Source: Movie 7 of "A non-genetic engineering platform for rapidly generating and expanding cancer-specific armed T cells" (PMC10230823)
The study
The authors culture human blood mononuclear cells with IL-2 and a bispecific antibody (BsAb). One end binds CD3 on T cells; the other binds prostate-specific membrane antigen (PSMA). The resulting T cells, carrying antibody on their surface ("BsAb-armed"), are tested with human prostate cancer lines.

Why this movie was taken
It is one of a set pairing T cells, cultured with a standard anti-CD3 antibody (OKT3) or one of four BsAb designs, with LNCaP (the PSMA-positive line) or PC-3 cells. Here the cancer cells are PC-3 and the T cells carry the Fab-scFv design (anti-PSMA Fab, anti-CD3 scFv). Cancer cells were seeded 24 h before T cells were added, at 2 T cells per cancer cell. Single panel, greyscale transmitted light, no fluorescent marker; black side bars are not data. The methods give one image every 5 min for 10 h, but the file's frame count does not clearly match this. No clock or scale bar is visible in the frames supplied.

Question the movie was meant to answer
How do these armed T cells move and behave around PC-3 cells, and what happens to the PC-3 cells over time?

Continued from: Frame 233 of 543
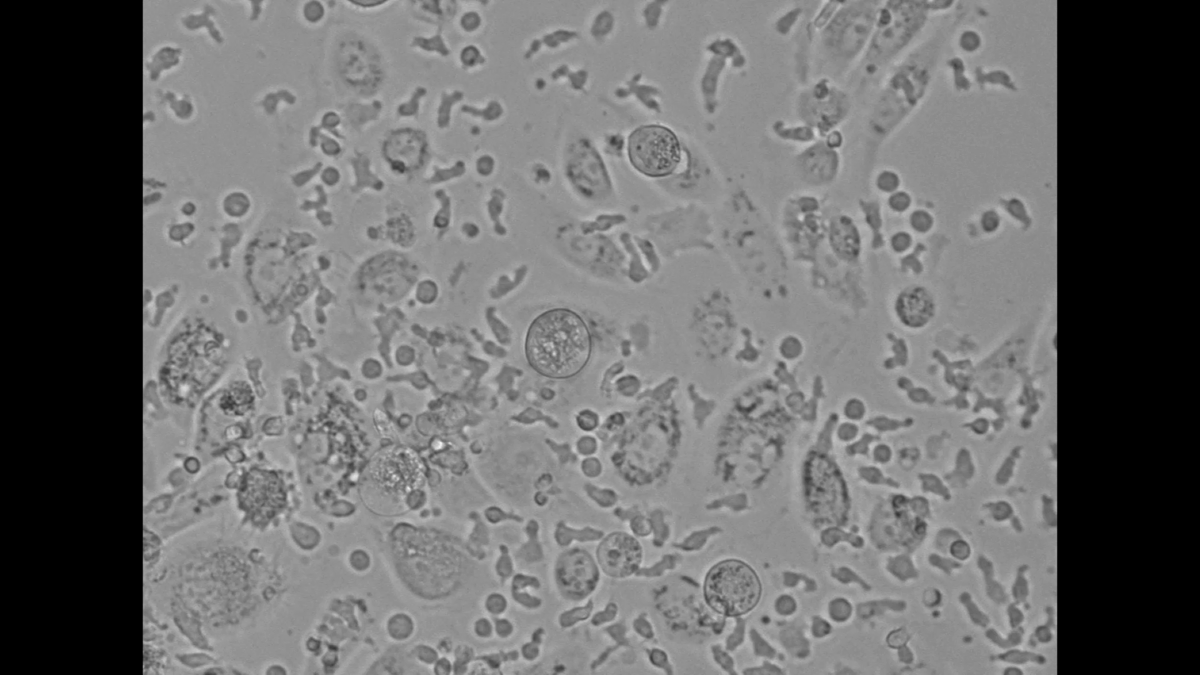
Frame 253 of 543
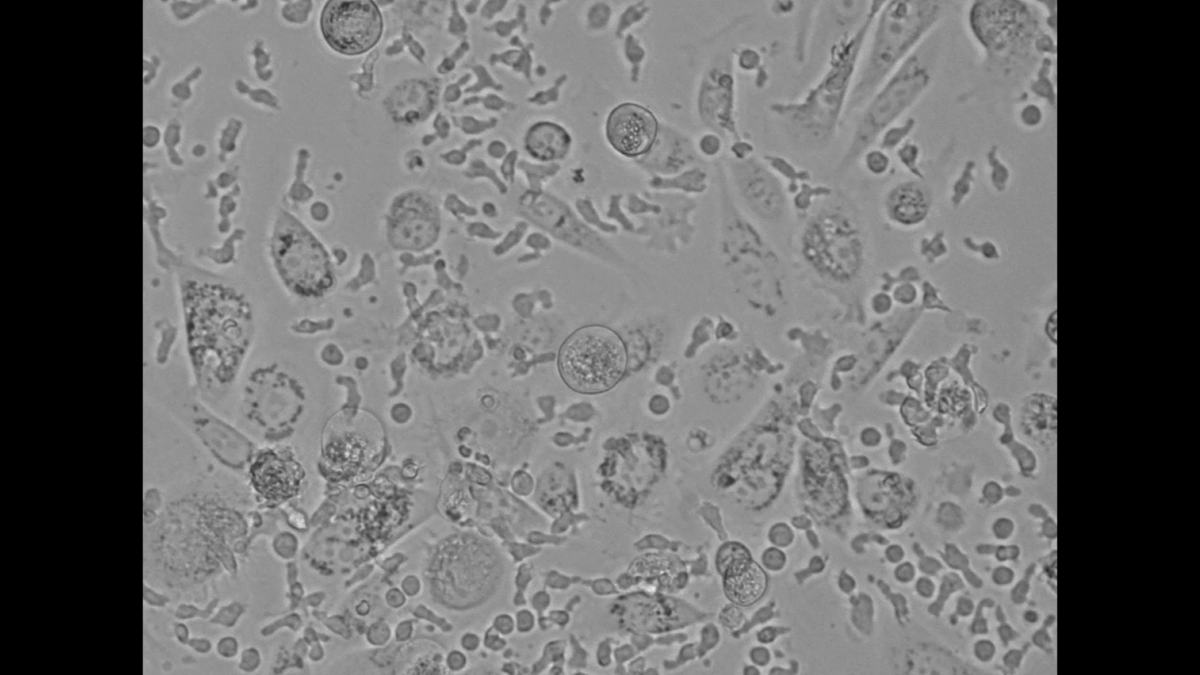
The co-culture still shows PC-3 cells dying next to cells that divide and keep their motility. The smooth lower-right sphere becomes two bodies by frames 235-238, each smaller than the parent, and the pair stays rounded and touching at 253. Following the bright bar in the parent, this is probably a mitosis; the bright vesicular body at its edge was already stuck there before the split.

The knobbly ball among the lower-left corpses neither respreads nor divides through frame 253, which makes simple retraction unlikely and favours apoptosis. The ballooned corpse beside it slides over its neighbours with its clear membrane unbroken. By frame 250 a vesicular corpse ringed by T cells enters near the right edge; its death happened out of view, so those T cells could be killers or later arrivals.

The oval cell above the central sphere, which had flattened, rounds again by frame 240 and stays compact, so its recovery was temporary or it is entering mitosis. Others cope: a broad granular cell at the left polarises into a teardrop by frames 250-253, the ring-granuled cell stays flat near the corpses, and one upper-right daughter elongates. Most T cells still crawl.

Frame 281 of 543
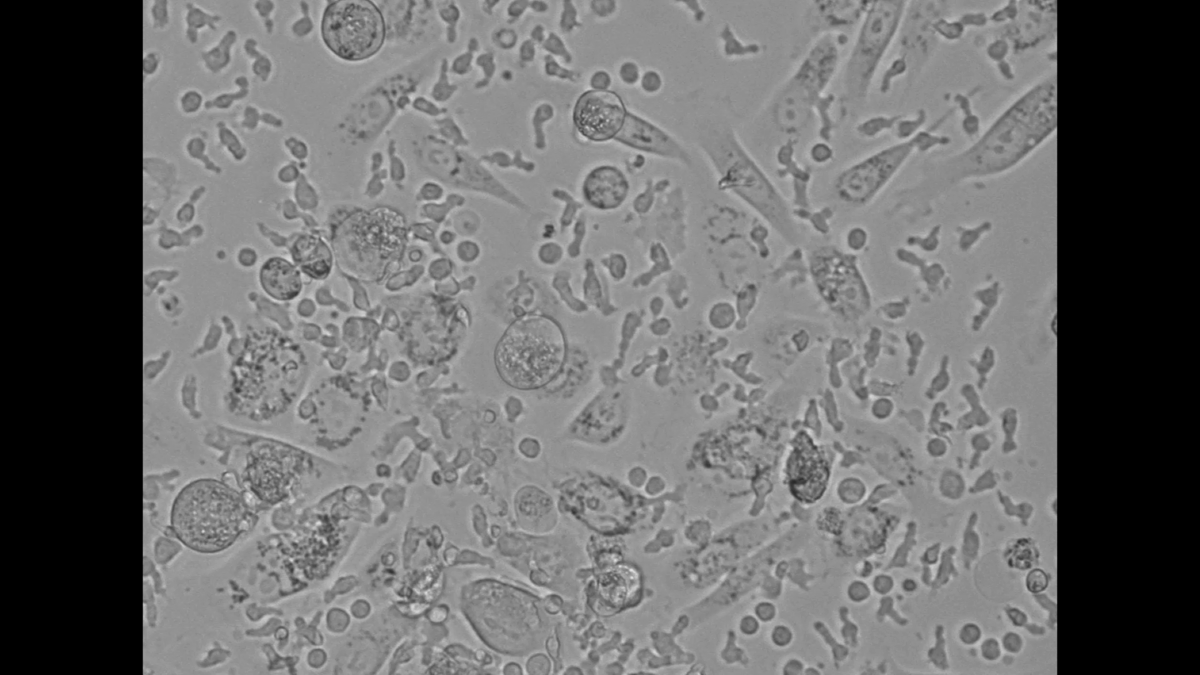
PC-3 cells are completing mitosis while T cells touch them. The teardrop cell at the left retracts by frame 258, stays a tight sphere through 277, and is replaced by two smaller spheres at 281; cleavage itself falls between images. The lower-right pair rounded since about 238 loosens from 271 and lies as two flat, granular, parallel cells by 277-281, so that division also ended with rebuilt adhesions. The broad, flat cell at the lower-left edge draws up by 265-268 into a taut sphere with small clear bulges at its margin; a bright band crosses its centre around 274, so mitosis fits better than swelling.

A lower-centre cell rounds from 256, has bright blebs at 272 and by 281 overlaps a vesicular corpse, so its fate is open. At lower right, an elongated granular cell collapses between consecutive images, 277 to 280, into a dense, rough body, resembling apoptosis with abrupt cortical contraction.

The knobbly ball loosens from frame 262, so apoptosis there is less certain: it may be fragmenting or respreading. The oval cell above the central sphere elongates without dividing, then rounds again, arguing against mitosis. Upper-right cells form spindles as T cells keep crawling.

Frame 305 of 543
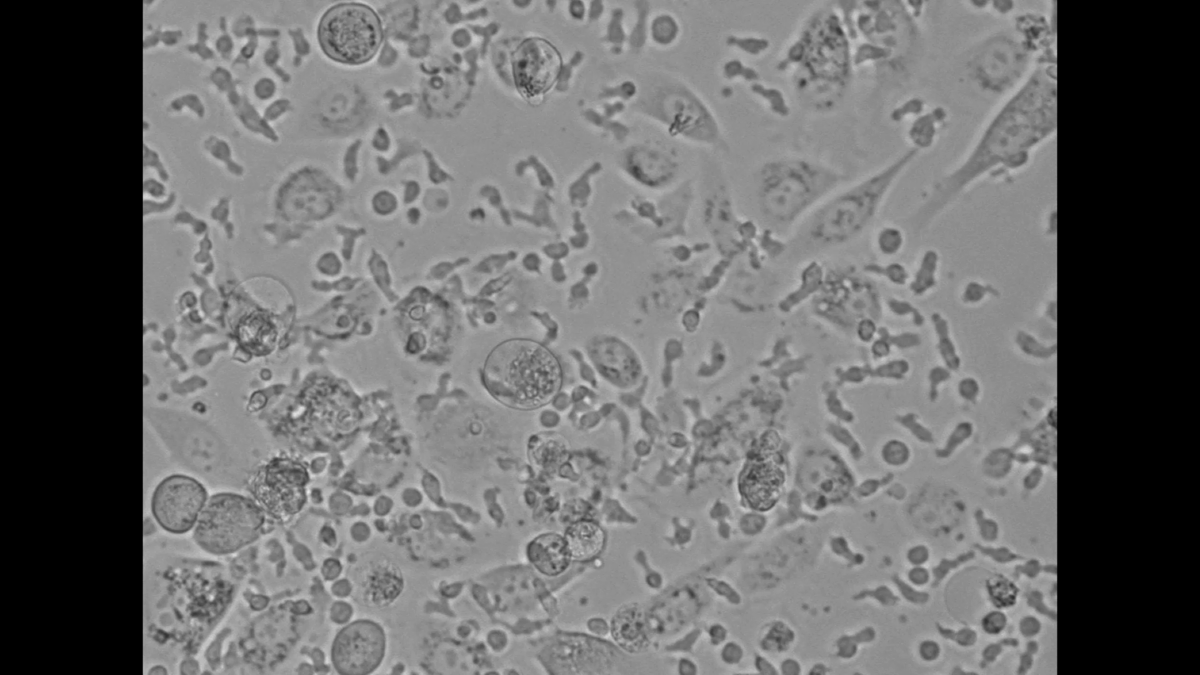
Another PC-3 division runs through here. The taut lower-left sphere stays single through about frame 293 and is two smooth, adjoining spheres from 295, although the furrow itself is not captured. The left daughter pair flattens by about 297-301, so that division seems to have ended with rebuilt adhesions. The rounded lower-centre cell is replaced by two small, adjoining granular spheres from 286; they have not flattened by 305, so this may be a division whose daughters are slow to reattach or damaged. The repeatedly rounding cell above the central sphere spreads again from 289, with its nucleus visible by 305.

Death continues beside these survivors. The knobbly ball that had loosened is seen as two bodies from 289-292, one pale and vesicular, one dense and blebbed: fragments of one cell or, as likely, two overlapping injured cells. Among the T cells nearby, a granular body carries a clear balloon, and its contents are compact by 305, consistent with membrane detachment and osmotic swelling. The central swollen corpse widens its clear rim without rupturing. T cells stay mostly polarised and mobile, so their contact still does not predict which PC-3 cell dies.

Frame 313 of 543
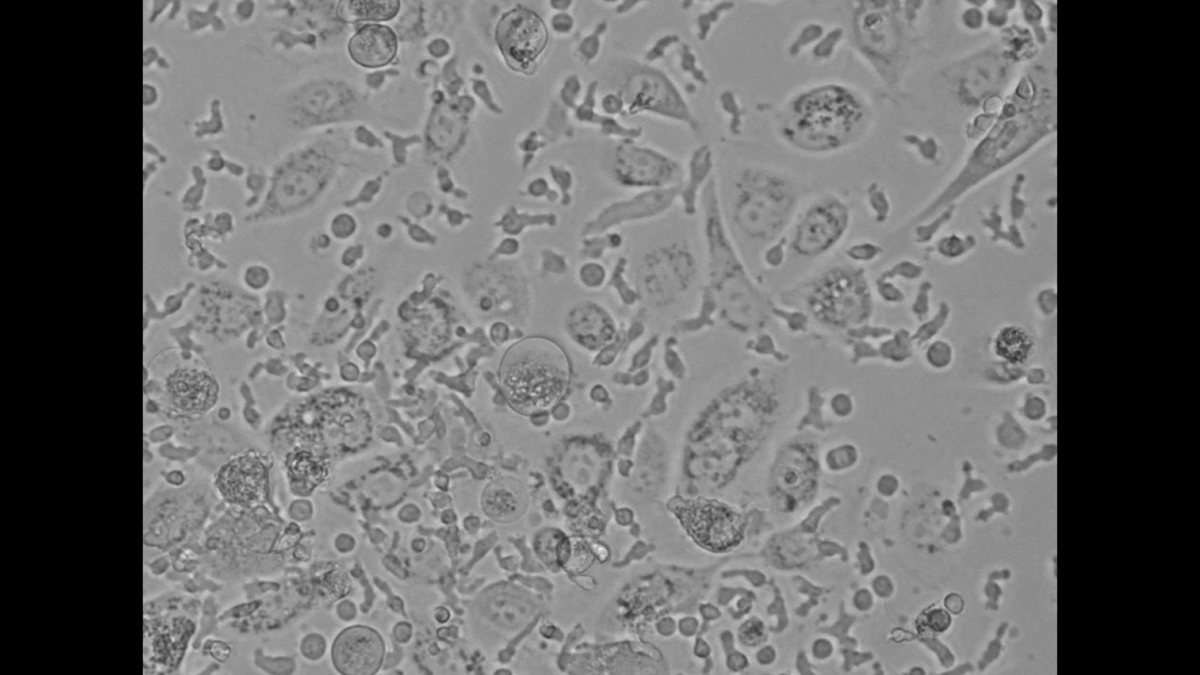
The lower-left division is completed: the paired spheres lose their taut outlines by frame 308 and are flat, granular and attached from 310, so both probable daughters have rebuilt their adhesions. A rounded PC-3 cell at the top edge is replaced by two smaller, adjoining spheres at 313, probably another division, although cleavage is not captured.

Corpses are being broken up as well as swelling. At the lower right, the granular body with a wide balloon has only a very faint rim by 307-310. T cells press against its granular contents at 310, and by 313 these are reduced to small pieces. The membrane may have ruptured, or crawling T cells may have pulled apart an already dead remnant; the rim is too faint to tell. The central ballooned corpse keeps its membrane.

The dense blebbed body and its vesicular neighbour at the lower left now lie clearly apart. Another rough corpse slides off a large spread neighbour, which remains intact. An upper-right granular cell rounds by 310, fate open, while T cells stay polarised and mobile.

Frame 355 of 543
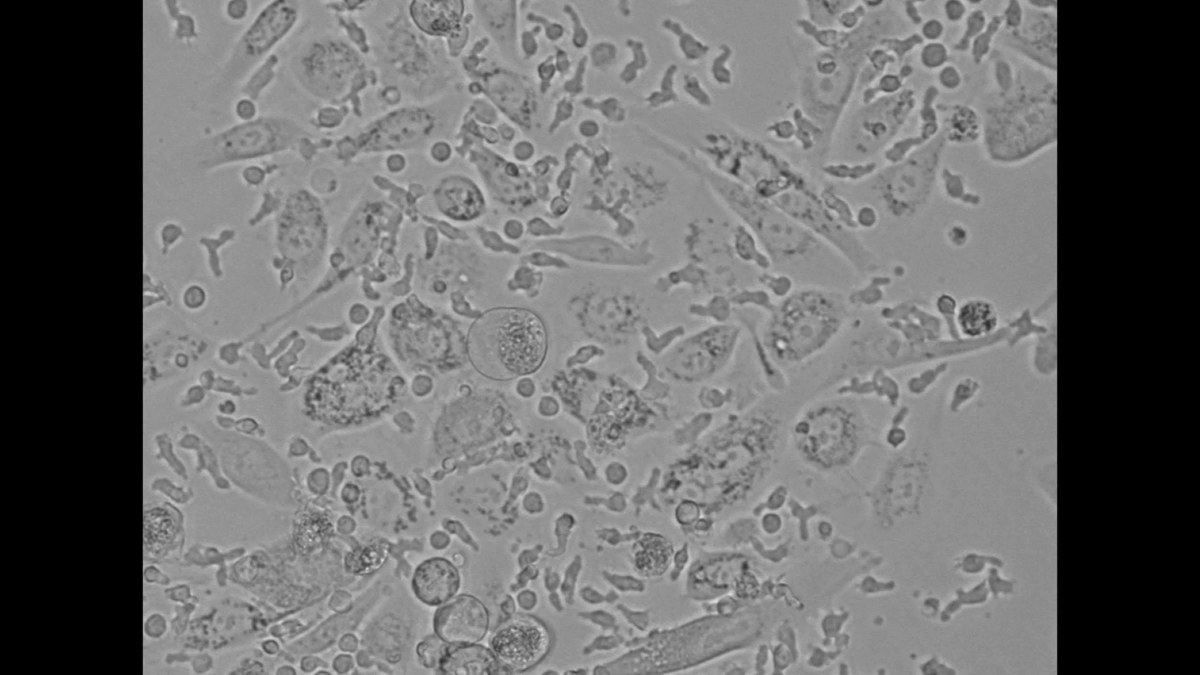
PC-3 recovery and cell-cycle progress are the main changes here, although damaged neighbours remain. The top-edge paired spheres stay rounded through about frame 320, then flatten and elongate by 327-334, strengthening the case for a completed mitosis whose daughters rebuilt their adhesions. The upper-right granular cell, whose fate I left open, respreads by 320 and becomes a long spindle from 341, so its rounding was reversible.

The central corpse keeps its membrane while its granular contents shift from one side to the other. They appear free of the cortex, moved by fluid flow or by rolling of the corpse. At the lower edge, a pale, smooth sphere is in view by 331 and stays single, while its granular neighbour contracts by 346-349 into a tight ball by 352-355 with granules spread through it; mitosis or injury could explain either.

A pale cell below the central corpse, touched by several T cells, narrows slightly by 355 but stays attached. T cells remain polarised and mobile, with no evident long-lived synapse.

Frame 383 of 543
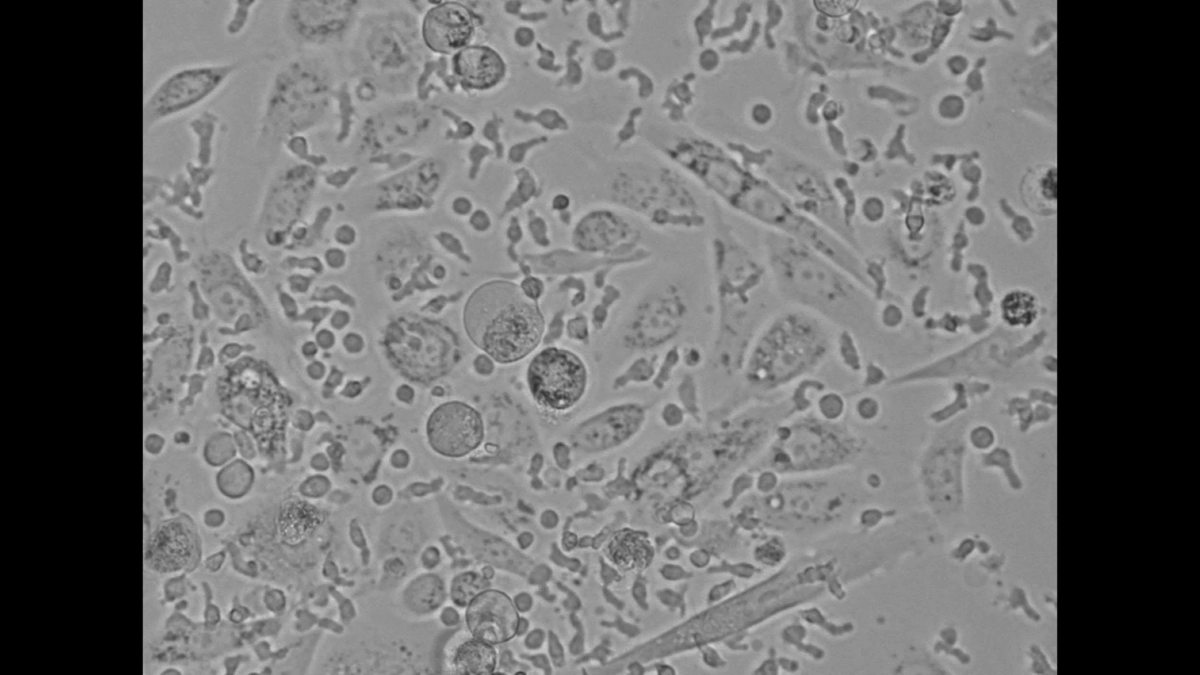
PC-3 cells keep dividing among T cells, and cleavage itself is now caught. The tight granular ball at the lower edge elongates with a clear waist at frame 370 and is two small spheres by 373, which begin to loosen by 382. At the left, a pale cell rounds by 364-370, is furrowed by 373-376 and is two separate smooth spheres by 379. A working contractile ring in both shows that these cells, with T cells at their edges, still have spindle and cortical machinery intact.

The pale cell below the central corpse retracts through 360, is compact by 361-364 with small blebs and T cells on one side, and is a taut sphere by 378-383. Mitotic rounding and early injury are both possible. Its granular neighbour rounds by 367-369 and carries its granules around a clearer centre, as organelles excluded by a spindle would lie. The large granular cell nearby keeps bright vacuoles and narrows, suggesting stress.

The central corpse still holds its membrane. T cells, some elongated and others round, keep changing neighbours, so persistent attachment to one target is not evident.

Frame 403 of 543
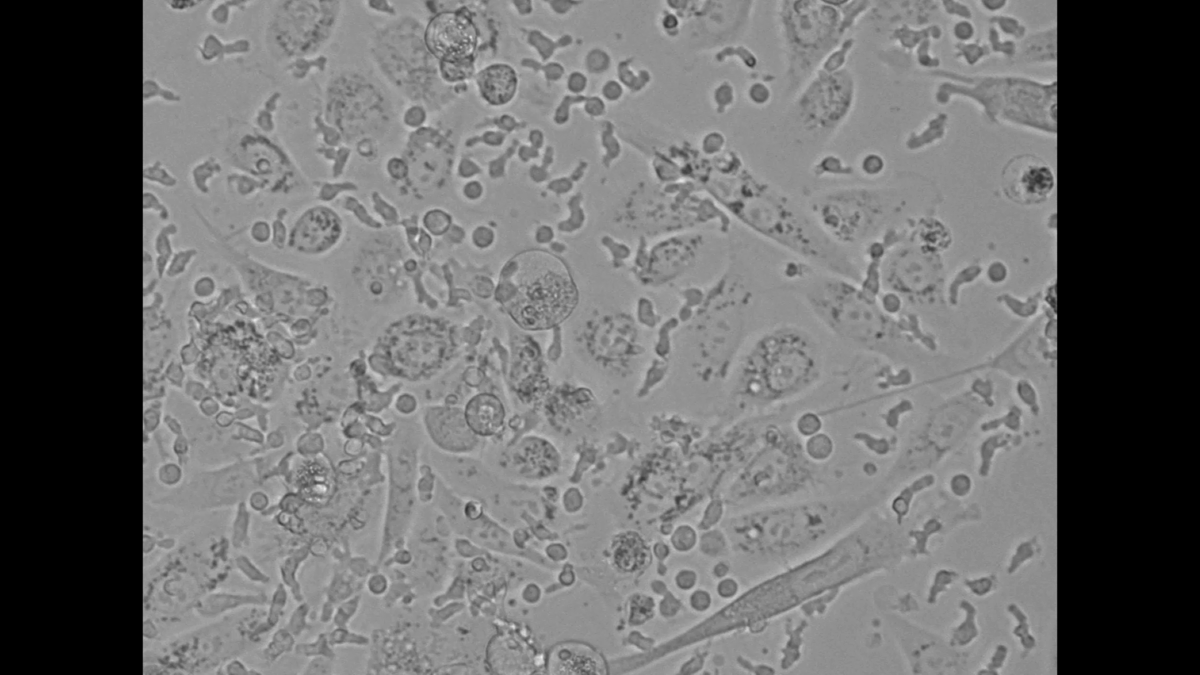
Two more PC-3 cells complete mitosis among these T cells. The dark rounded cell beside the central corpse keeps its granules around a clearer centre, elongates by frame 388-390, has a deep furrow at 391-393 and is two taut spheres by 396. By 400-403 both daughters loosen and flatten, so the granule ring was organelles displaced by a spindle.

The pale sphere next to it becomes two-lobed by 385-386 and two bodies by 388-390, so it too divides. The products differ: one flattens by 400-403, while the other stays round with bright vesicles, a damaged or slower daughter. The pair of pale spheres at the left is no longer rounded by about 390, consistent with both reattaching.

At the left, the large granular cell draws into an oval, then spreads with a rough outline as T cells crowd its margin by 403. That could be recruitment to a stressed target, but death is not shown. The central corpse's membrane still holds as its contents redistribute, and a lower-edge sphere has ballooned.

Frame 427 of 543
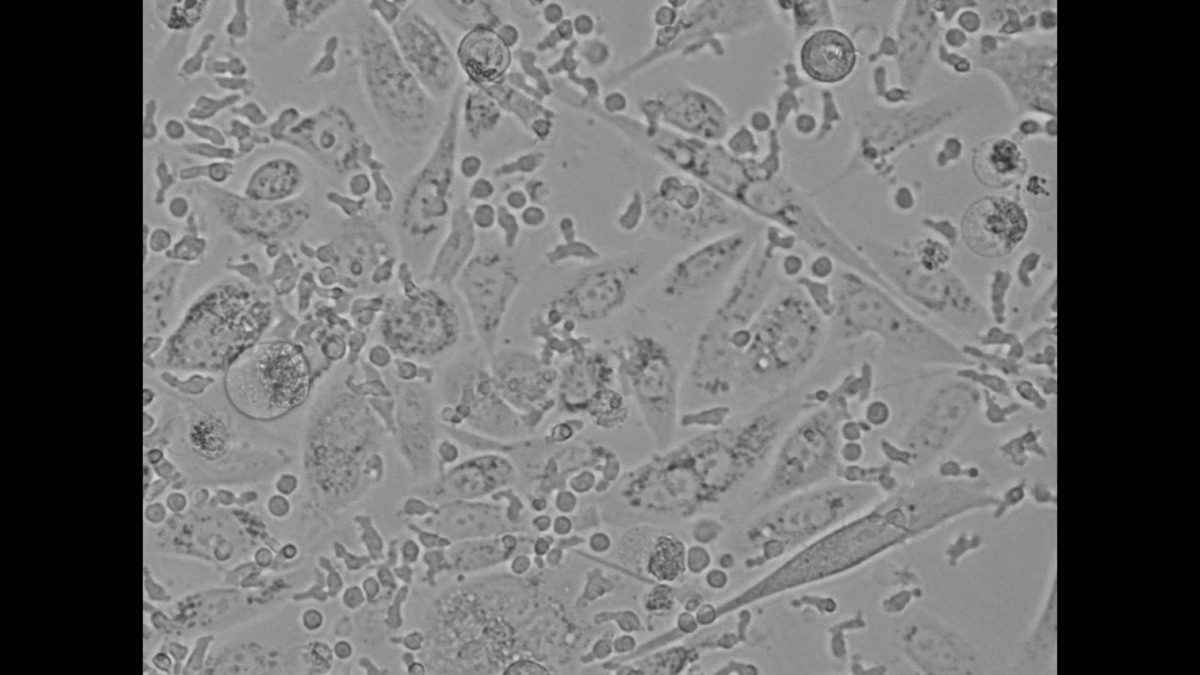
PC-3 cells rebuild their adhesions more often than they die in this interval. The vesicle-bearing daughter I called perhaps damaged loses its taut outline by frame 415 and is flat by 419-423, so that division now appears to have given two attached daughters. The large granular cell crowded by T cells contracts by 411 but broadens again by 423-427, so their gathering did not commit it to death.

The central corpse slides leftward across living neighbours, its swollen membrane intact. The ring-granuled cell it passes stays flat with its nucleus visible, so corpse contact alone is not toxic. The dense granular corpse also slides off a large spread cell without visible harm.

Near the lower edge, another dense body bears a clear balloon by 427, suggesting secondary necrosis. At the upper right, a PC-3 cell rounds by 415 and stays undivided, either in mitosis or injured. T cells mix round and polarised forms and keep changing partners.

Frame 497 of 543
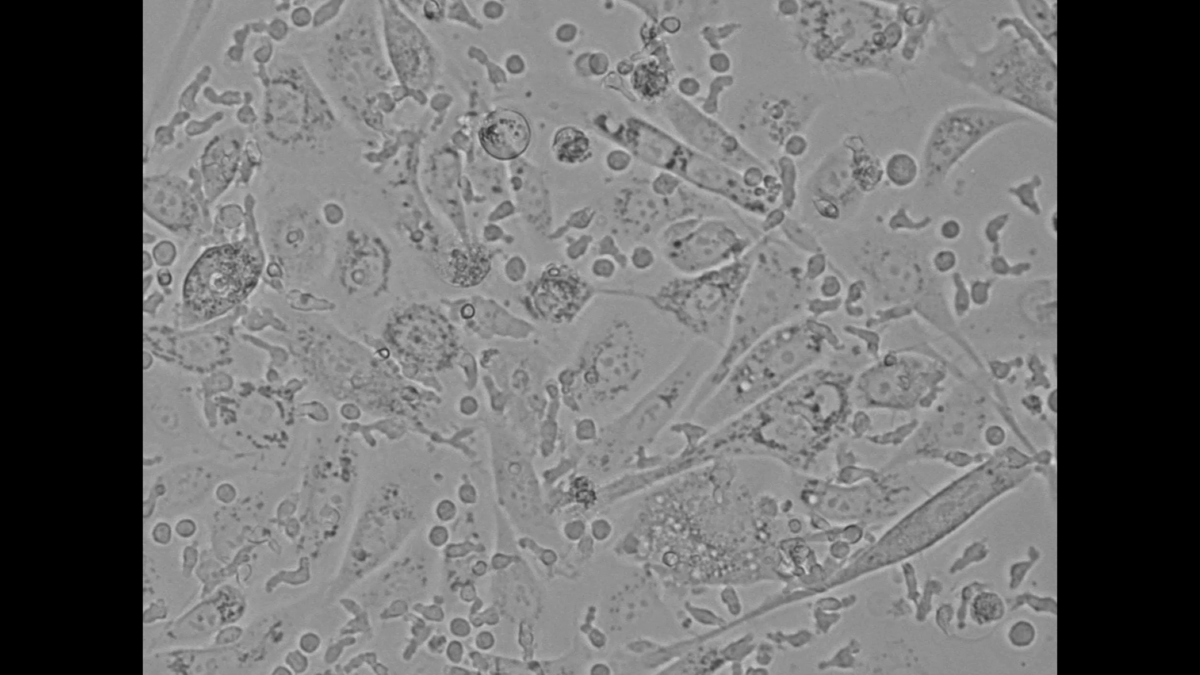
PC-3 cells still resolve rounding in different ways. The upper-right cell whose fate I left open stays a sphere through 436, elongates by frame 439 and is two adjoining spheres by 442, so it has almost certainly divided. The daughters stay round past 457; at least one then loosens and flattens into an elongated cell by 485-497, rebuilding its adhesions.

A granular cell near the centre instead migrates while flat, narrows by 485 and is a rough ball by 497, tethered by a thin strand. This may be early apoptosis, but it could still respread. The large granular cell at the left contracts repeatedly with T cells at its edge, rounding almost fully by 478, yet its nucleus is visible at 497, so it is stressed but not shown to die.

Swollen corpses keep drifting through. The central one slides out of the field at the left by 436, its membrane still unbroken. Two at the right have little clear envelope around 448-454, but a rim is seen again on the larger by 457-469, so rupture is not shown and focus may hide thin membranes. T cells remain mobile and mixed in shape.

